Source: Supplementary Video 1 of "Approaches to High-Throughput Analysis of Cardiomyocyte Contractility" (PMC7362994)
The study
The authors isolate single heart muscle cells (rat, mouse, guinea pig, human) and use a scanning microscope, the CytoCypher system, to record contraction and calcium in many cells per dish, also asking how such data should be analysed statistically.

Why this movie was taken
To illustrate the instrument's automatic cell-finding mode. It is a screen recording of the software. Left: controls and a list of measured cells. Top centre (green frame): overview mosaic, in the paper about 3500 x 1600 µm. Top right (blue frame): closer view, with an orange box on the current cell. Bottom (orange frame): that cell enlarged. Green rectangles in the overview mark where measurements were taken. The paper does not explain the red and green zones in the bottom panel; it says length can be measured by sarcomere pattern or by edge detection. Images appear to be bright-field, without fluorescence. Preset criteria include area 1000-6000 µm², aspect ratio 0.1-0.5 and avoidance of overlapping cells. Species, treatment and pacing rate are not stated for this movie; there is no clock or scale bar, and many frames repeat.

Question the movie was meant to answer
How does the system choose and handle cells in a mixed field, and which objects does it take or pass over?

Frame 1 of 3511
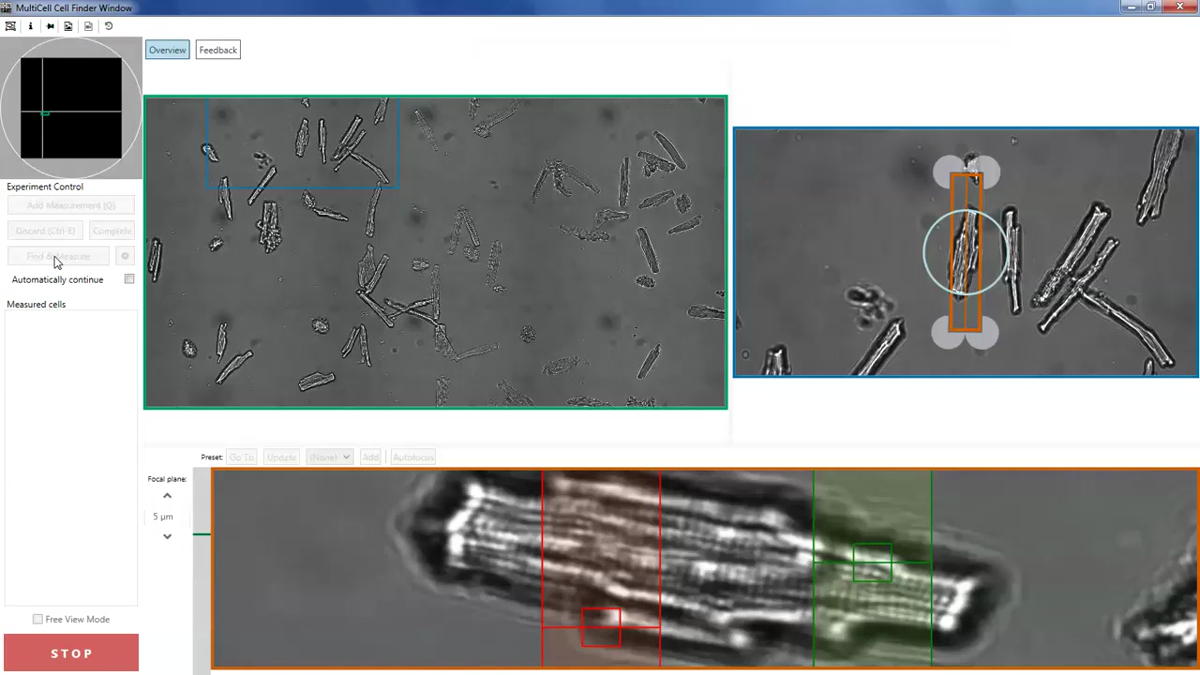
The field holds heart muscle cells that have been freed from their neighbours, so each must contract on its own, without the pull of surrounding tissue. In a healthy adult cardiomyocyte, known from other work, an action potential opens L-type calcium channels, the entering calcium releases more from the sarcoplasmic reticulum, and myosin pulls on actin until SERCA and sodium-calcium exchange clear the calcium and the sarcomeres lengthen again. The search asks which cells still have the structure to report that cycle.

Isolation has left a mixed population. Many cells remain elongated rods, while a few are compact, rounded and granular, probably hypercontracted after membrane damage let calcium in and locked the myofilaments short. Other rods touch or cross, which would confuse outlines and let one cell's shortening move another. Faint, grainy bodies may be dying cells or ghosts, though poor focus could also dim them.

The boxed first candidate is a separate rod. Enlarged, it has blunt, uneven ends, probably where it once joined its neighbours, lengthwise myofibril bundles, and fine cross-striations clearest toward one end, so its sarcomeres are still in register there. The measured list is empty and no cell is marked in the overview. A single frame cannot show whether this cell is beating.

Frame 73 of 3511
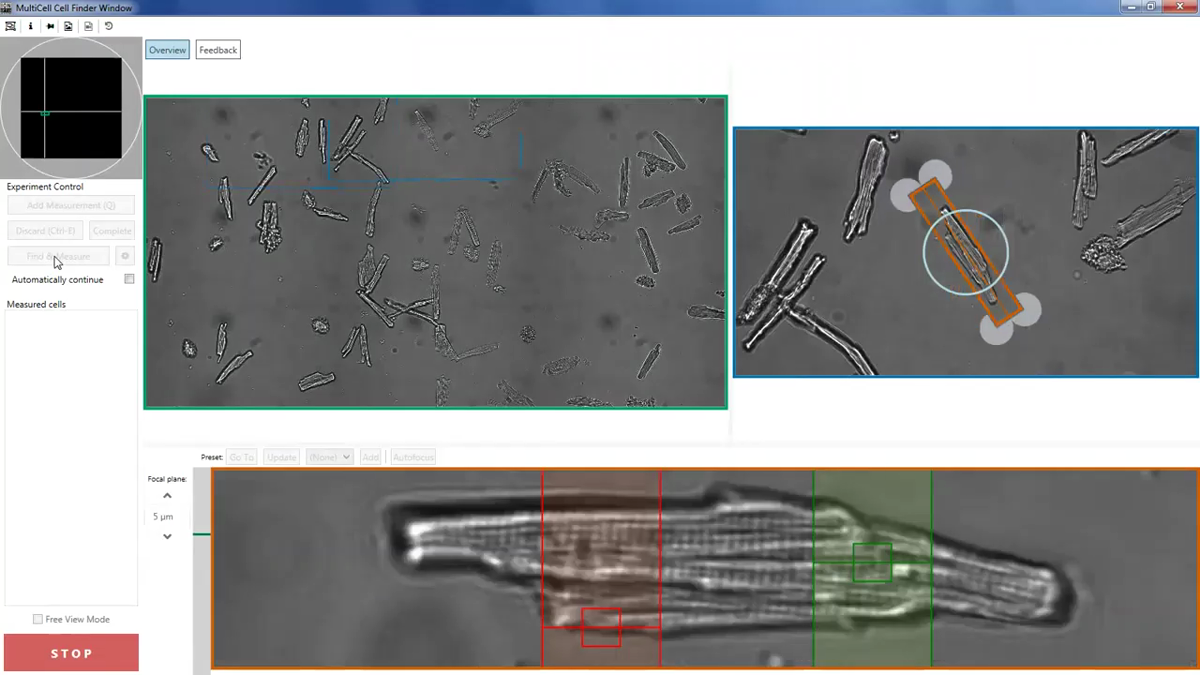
The first rod proves more orderly than it looked. As focus was swept through it, sharp cross-striations appeared along much of its length, blurred, then returned, so my earlier impression that register was clear mainly near one end reflected focus, not local sarcomere disarray. The ends of the cell stay in place while its texture changes, so this is not contraction, though a brief twitch could have been missed.

The search then left this cell with the measured list still empty. Preserved striations evidently were not enough; perhaps it failed to respond to pacing or its sarcomere signal was too weak, but the reason is not shown.

The new candidate is an isolated, slender rod, well clear of the crossing cells. Regular striations cross its myofibril bundles, so its Z-discs remain aligned. One end steps down to a narrow prong, probably where it interlocked with neighbours at intercalated discs. Nothing yet shows whether its excitation–contraction coupling works.

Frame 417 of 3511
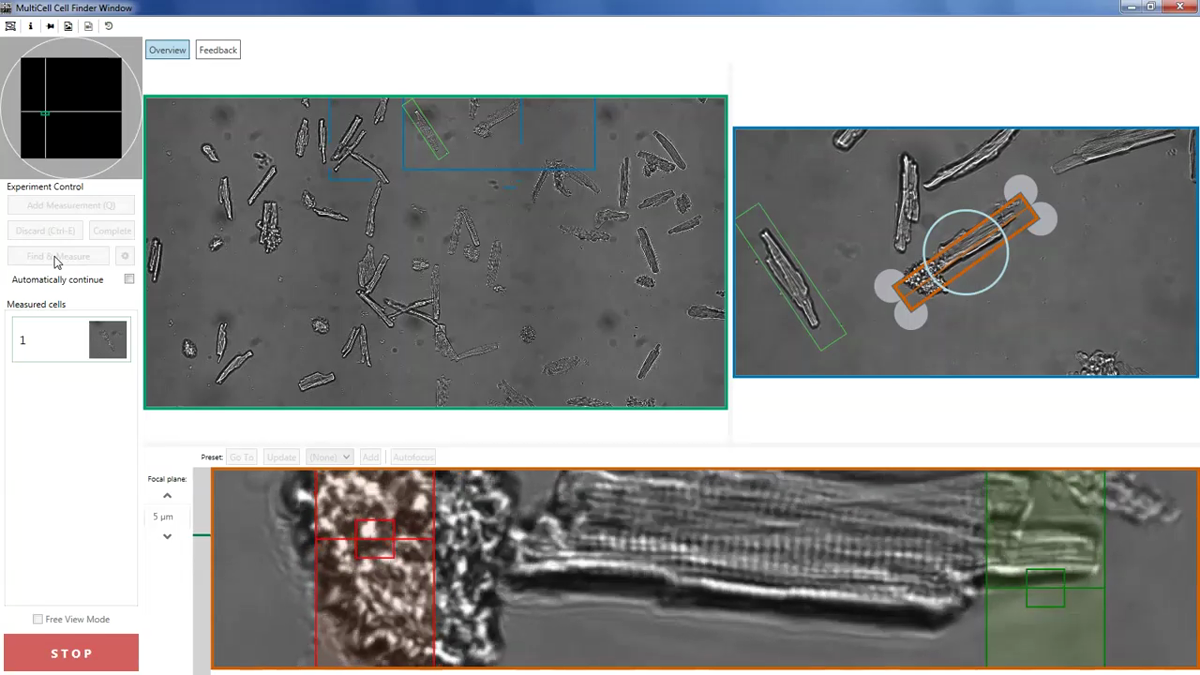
The slender rod becomes the first cell in the measured list, is marked in the overview, and beats while it is recorded. Around frames 169, 199, 229 and 259 its two ends move toward each other and then return, while its middle hardly moves, as expected of a free cell pulling equally on both ends. It shortens by at least 1.4%, about once every 30 frames in the frames sampled. Nearby rods shorten in the same frames, so a shared pacing stimulus is probably driving them. The paired zones moved out to the cell's two ends as the entry opened, which suggests whole-cell length was tracked by edge detection.

The next candidate is compromised. A rod with well-aligned striations abuts a coarse, granular mass with no visible sarcomeres, probably a hypercontracted, dead neighbour still attached at the intercalated disc, though a ruined end of the same cell is possible. During the first cell's beats the striated part also shortens while the mass stays still. The sharp boundary favours two cells: in other work, high calcium closes gap junctions, sealing a survivor from a dying partner. The finder has boxed both as one object, with one zone on the debris, so that edge might not follow the living cell's shortening. It has not been measured yet.

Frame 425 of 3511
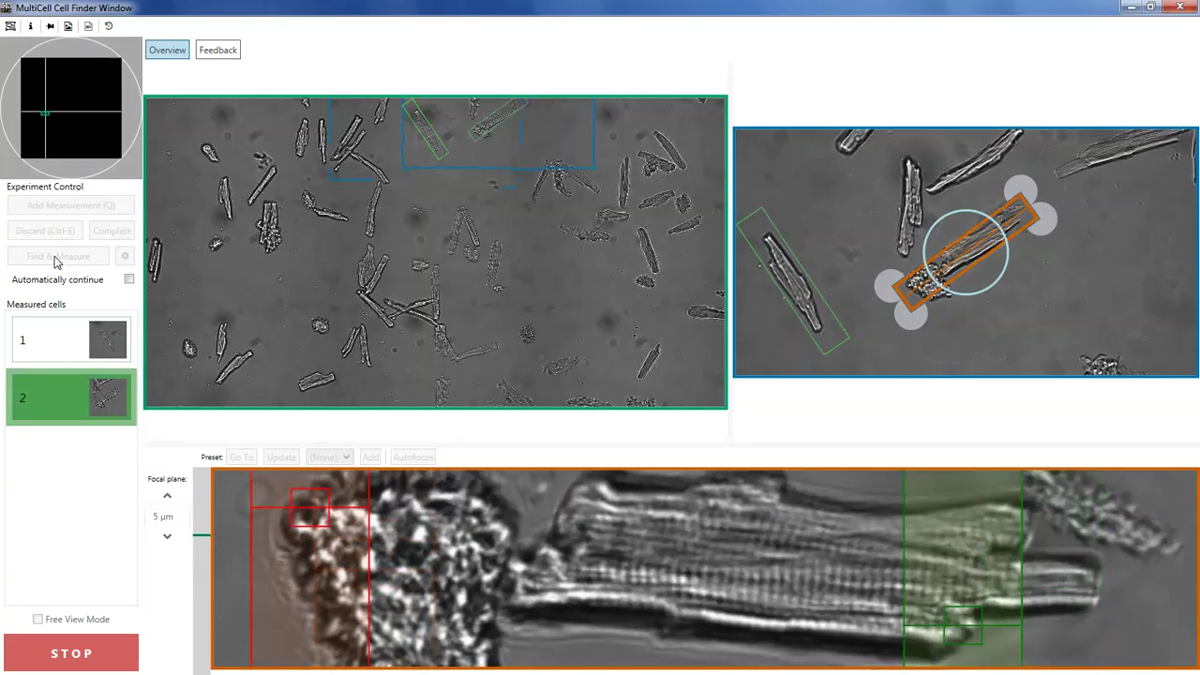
The living rod and its granular partner have been accepted as one object: they become the second entry in the measured list and gain a marker in the overview. The selection rules evidently read the joined pair as one cell-shaped outline, although probably only the striated part can contract. Its cross-striations remain regular, so its sarcomeres have survived beside the ruined mass.

The tracking zones now sit on the mass's outer border and the rod's stepped shoulder, short of its narrow prong, consistent with edge detection. That placement matters because the mass stayed still while the rod shortened beside it: an edge on the mass would miss the movement of the rod's near end, and dividing by a length that includes dead material would lower fractional shortening further. If the contact adheres, the mass could also load the living cell.

The junction and prong tip keep their spacing along the cell, with only a sideways re-centring, so no beat falls within these few frames.

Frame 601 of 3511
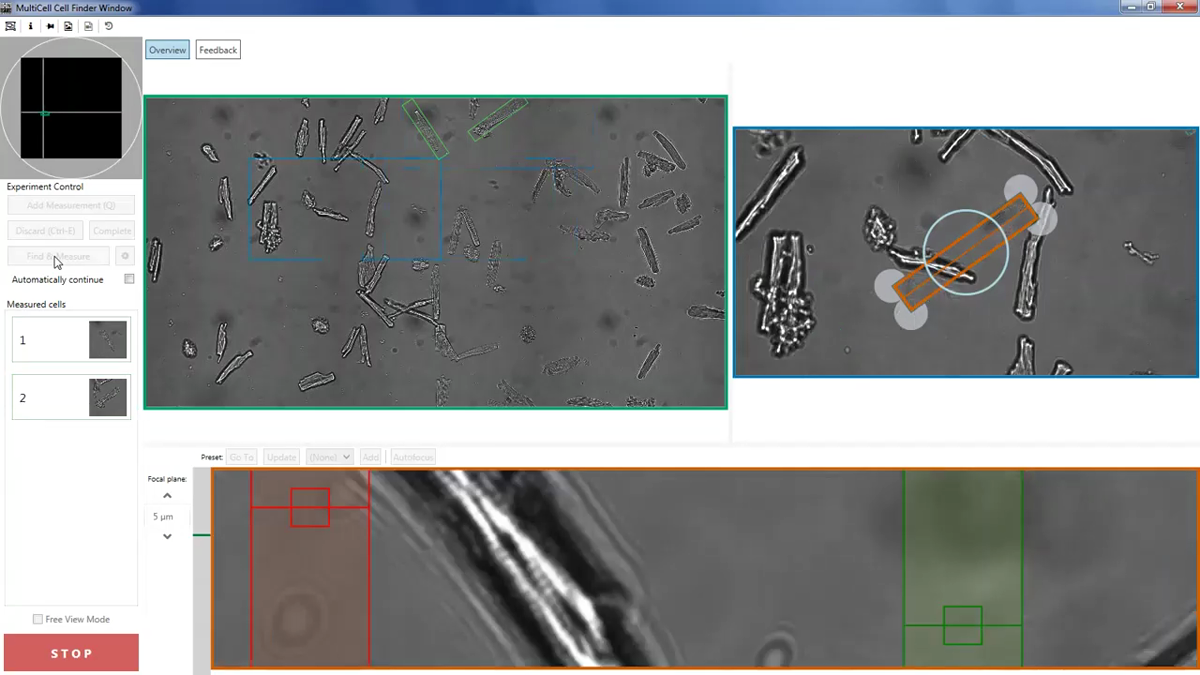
The living rod beats while its entry is active, and its granular partner does not. Around frames 439, 499 and 529 the rod's near end moves away from the mass and its prong tip moves inward, then both return; the largest sampled beat shortens the rod by about 1%. The mass holds its position throughout, so the contact between them must give slightly with each beat. The tracked edge on the mass therefore records none of the rod's shortening, and the shoulder edge catches only about a third of it. The later beats look smaller, perhaps only because these frames fall at a different point in the twitch.

After the entry closes, the view passes a slender, strongly refractile rod with a rounded, granular body near one end. Beside it, parallel rod-like arms run into a coarse, granular clump. Preserved and collapsed muscle therefore lie side by side more than once, probably because membrane damage during isolation overloaded some cells, or parts of cells, with calcium while adjoining sarcomeres survived.

The box keeps its previous tilt across the refractile rod and the zones cover bare background, so this looks like transit rather than a choice. The list still ends at two.

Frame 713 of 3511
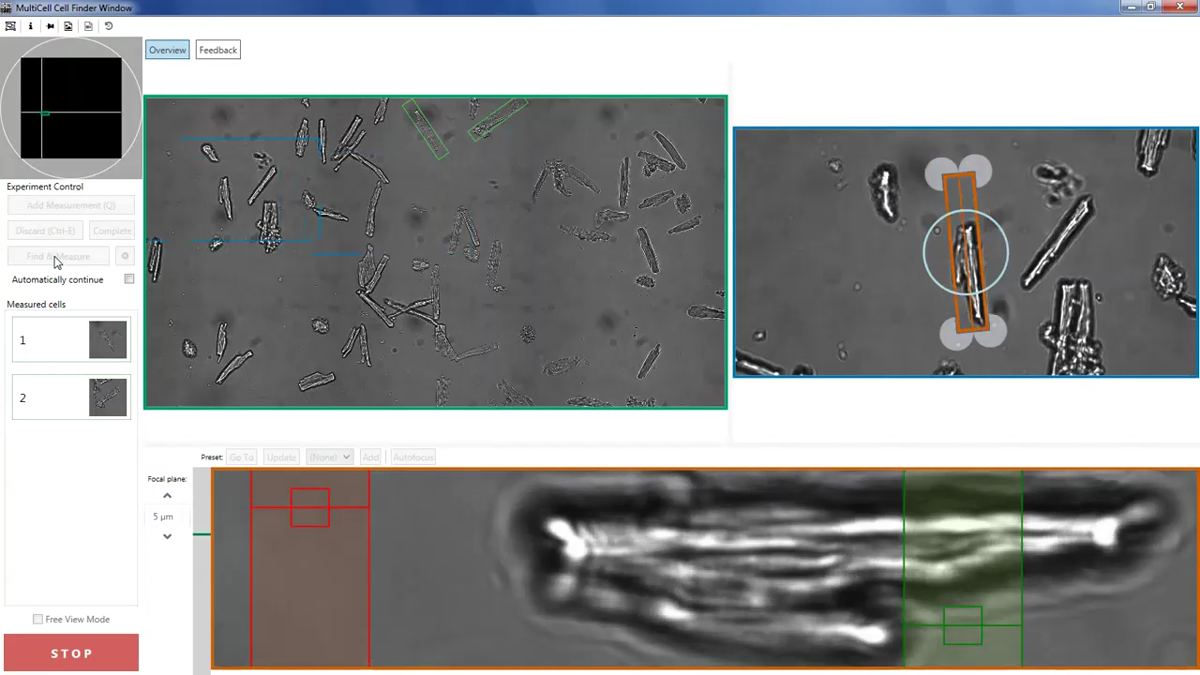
The search passes over a long, gently bent rod even though it contracts strongly. Once focus sharpened, that rod showed continuous myofibril bundles and fine cross-striations, clearest beyond its kink. Around frame 679 both of its ends pull inward together, shortening it by about 4%, and it returns to length by the next sampled frame while the striated rod beside its narrow end moves far less. The bent rod is therefore excitable and its myofilaments work, so failure to contract cannot explain why it was left. Other reasons remain possible: its narrow end lies almost against its neighbour, which could confuse its edge or obstruct shortening, and its bend means a straight-line length would mix shortening with any change in curvature. The list still ends at two. The refractile rod seen before it was never framed by the box, so it was passed in transit rather than examined.

The new candidate is a shorter rod with two unequal arms lying side by side, either one cell with a stepped intercalated-disc end or two cells still joined laterally. It is still defocused, so sarcomere order cannot yet be assessed, and the zones do not match its ends.

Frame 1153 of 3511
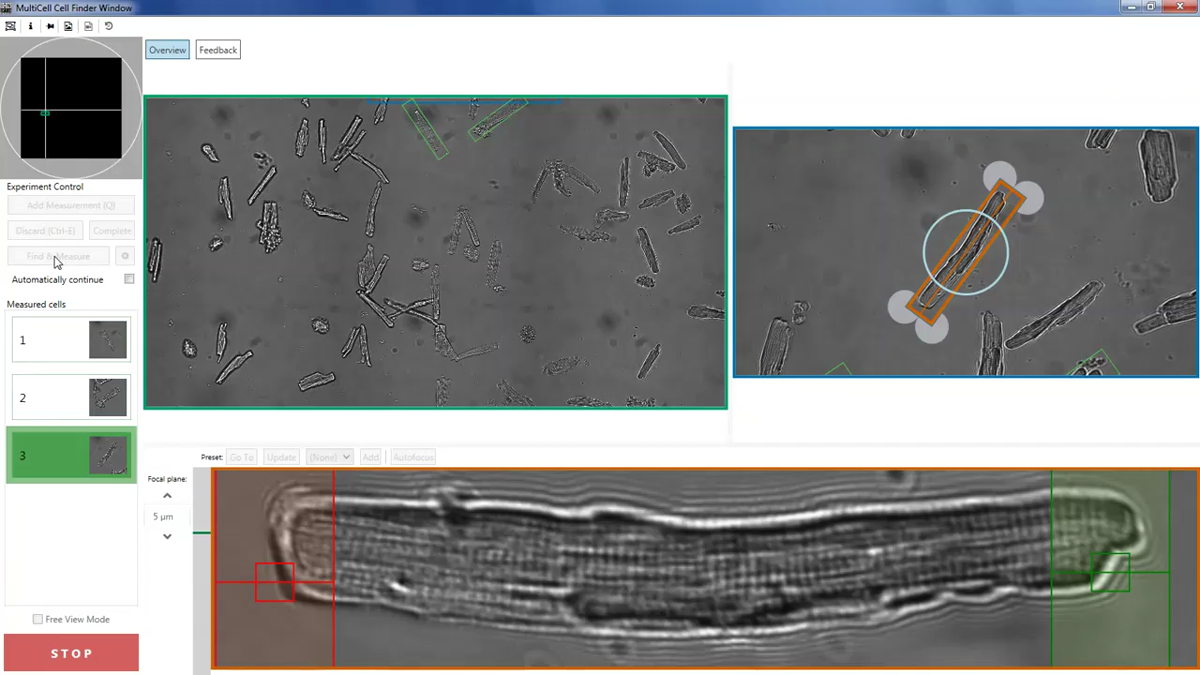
The third cell to be measured is an intact, separate rod whose contractile machinery is well ordered and working. Regular cross-striations run through most of its length, so Z-discs are aligned across neighbouring myofibrils. Around frames 1039, 1069, 1099 and 1129 both ends move inward and then return, shortening it by about 1% at the largest sampled beats, again about every 30 frames, while other rods in view move with it. Its blunt, stepped ends probably mark former intercalated discs, and its scalloped flank may be where lateral contacts were pulled apart. Unlike the second entry, both tracked ends belong to living muscle, so edge tracking can report its own shortening.

Two cells were passed over first. Better focus brought out hints of banding in the two-armed rod, without settling whether it is one cell or two. A slender, isolated rod with faint striations was also left. It does not shorten in the frames held in focus, but that stretch is shorter than one beat interval, so a weak pacing response is only one possibility.

The zones reached the third cell's ends only as its entry opened, so their earlier mismatch on other candidates says little about those cells.

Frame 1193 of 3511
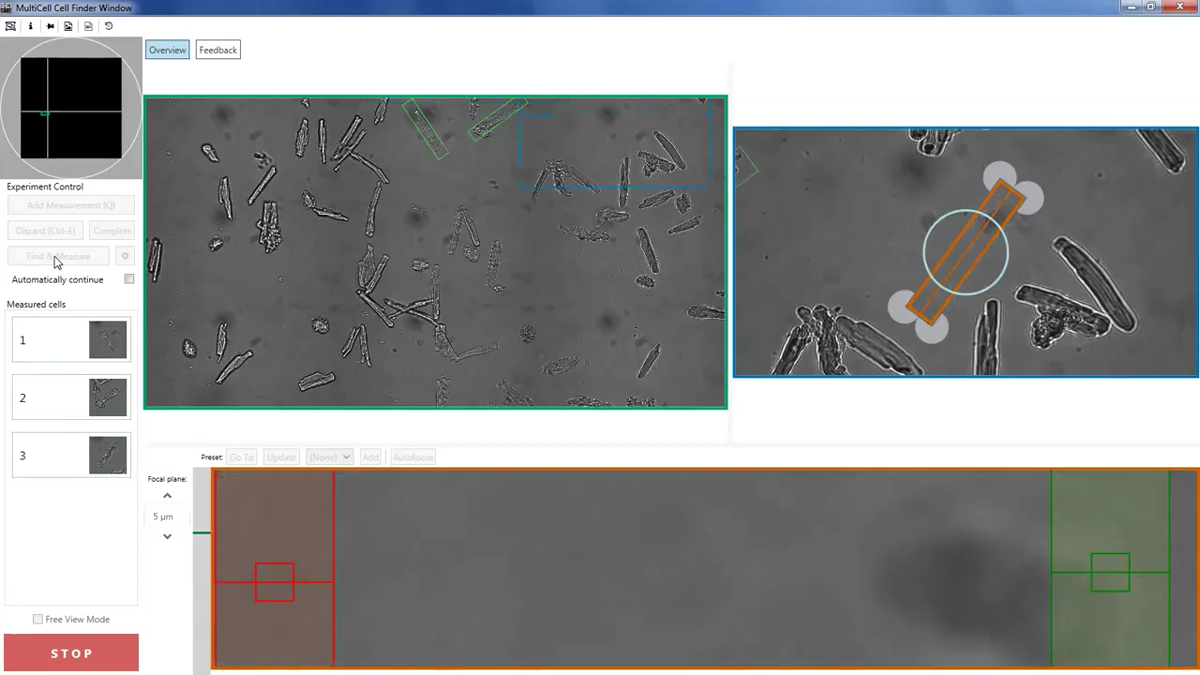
The third cell beats once more, more weakly in the frame sampled, around frame 1159. It then finishes its entry back at its resting length, with its striations unchanged, so it shortened and relaxed repeatedly without damage that these frames can show.

The search then crosses a tight cluster of overlapping rods and reaches cell-free medium; the soft dark patch there is probably out-of-focus dirt, not a ghost cell. The list stays at three, and no new candidate is in the box. This could be a pause in transit, so it does not show that nearby cells were rejected.

Around the gap, rods fan out from an irregular, granular centre, and another rod lies against a granular clump. Some are probably incompletely separated cells, some hypercontracted muscle. A smooth-sided rod close to the clump keeps its elongated form. These cells match their arrangement in the overview, so they have settled and stayed put, which lets the finder return to mapped positions.

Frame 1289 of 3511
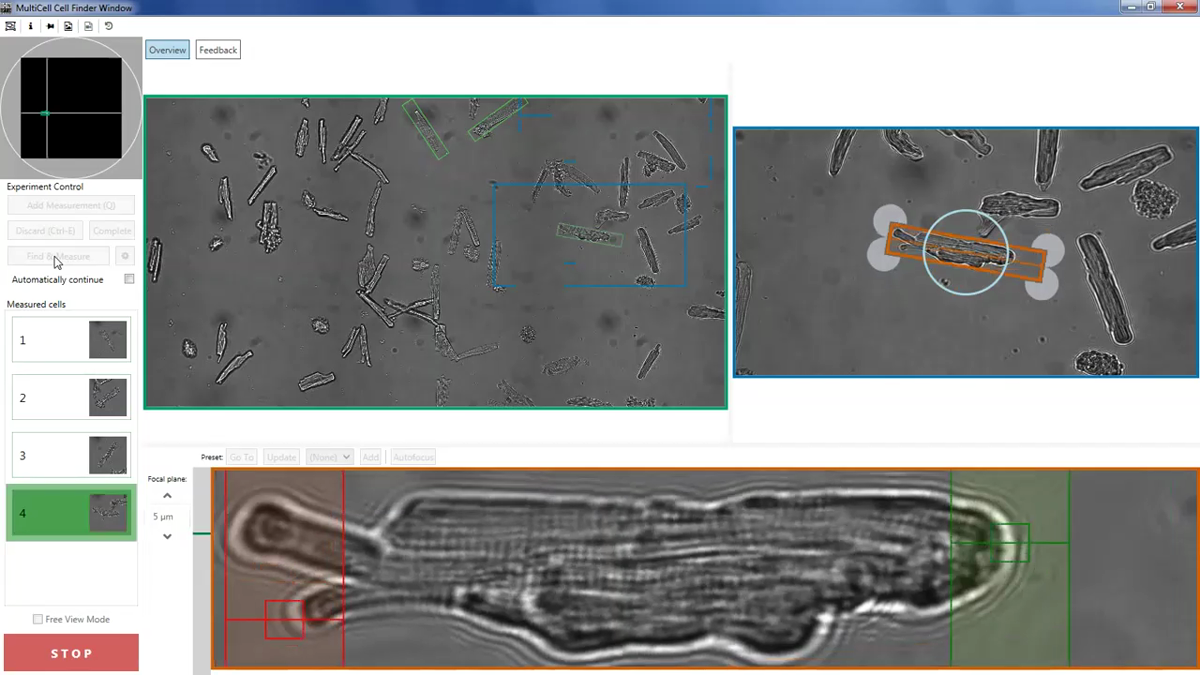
The fourth cell to be measured has damaged-looking edges but a preserved contractile core. Once it is back in focus, regular cross-striations run through its central and upper myofibril bundles, so Z-discs remain aligned there, while its lower flank is lumpy and less clearly banded, perhaps where isolation tore lateral contacts or injured the membrane. Two round-tipped fingers project from one end, probably steps of a former intercalated disc, though the longer one, set off by a bright border, could be a remnant of a neighbour.

The box turned to match the cell's long axis, and the zones reached its ends as the entry opened. The tracking square sits at the shorter finger. With no striations resolved there, that edge may mostly be carried by the body's shortening, or bend independently of it. A ragged outline therefore did not exclude this isolated cell. Around frame 1267 both ends draw in by well under 1% and recover, but focus is still settling, so I cannot tell a beat from a change of focus.

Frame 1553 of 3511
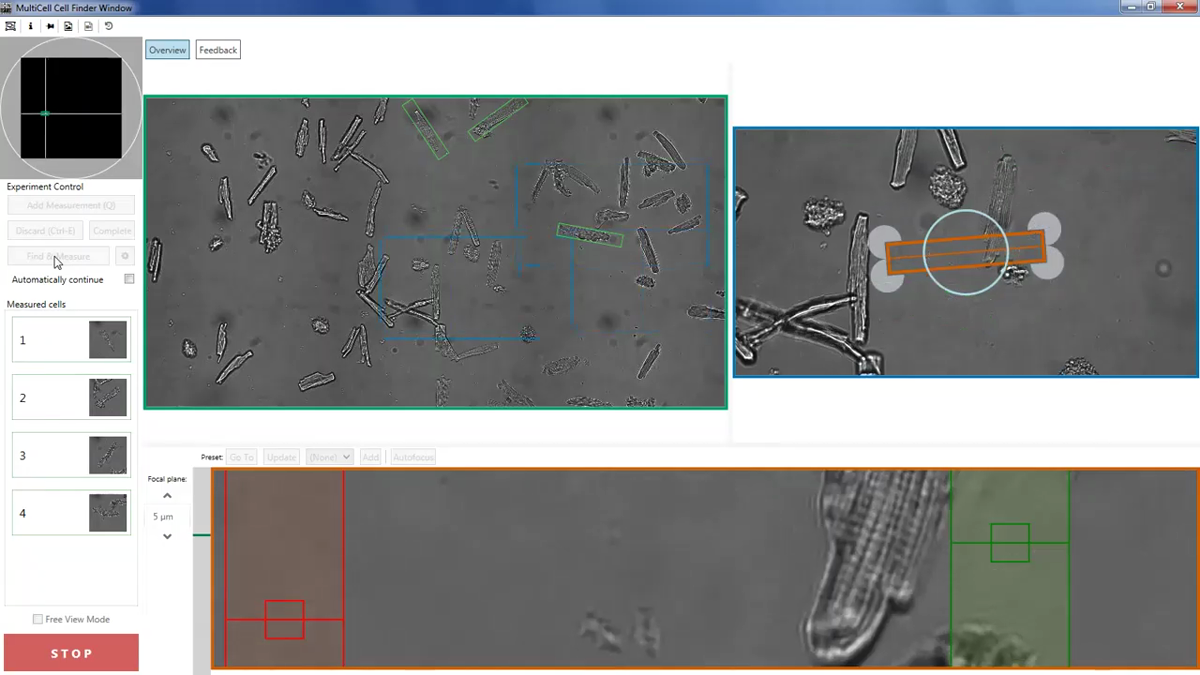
The fourth cell contracts clearly while recorded, despite its damaged edges. Around frame 1339 its body shortens by about 2.6% and recovers, and both unstriated fingers move inward with the body, so they are mostly carried by it. Several rods in view shorten in the same frame.

The finder then examines its immediate neighbour, a shorter, broader cell with a lumpy outline and a splinter-like arm at one flank. Focus reveals cross-striations near its blunt end and in patches through its middle, so some sarcomeres are still aligned. Yet this cell shows no movement around frames 1339, 1399 and 1429, while a nearby rod shortens by 2-3%. It leaves without being added, and the zones never reach its ends. A missing response to pacing would explain that, perhaps because its membrane or calcium release has failed, although no reason is shown.

The search now moves to a sparser region, where the box still holds its previous tilt and lies across a rod's tip and bare medium, so this looks like transit rather than a choice. That rod corrects my first note: faint and grainy at low magnification, it has lengthwise bundles and regular cross-striations when enlarged. Faintness therefore does not mean lost sarcomeres. Striations do not prove an intact membrane, though, since permeabilised cardiomyocytes can keep them. A granular clump lies beside its tip.

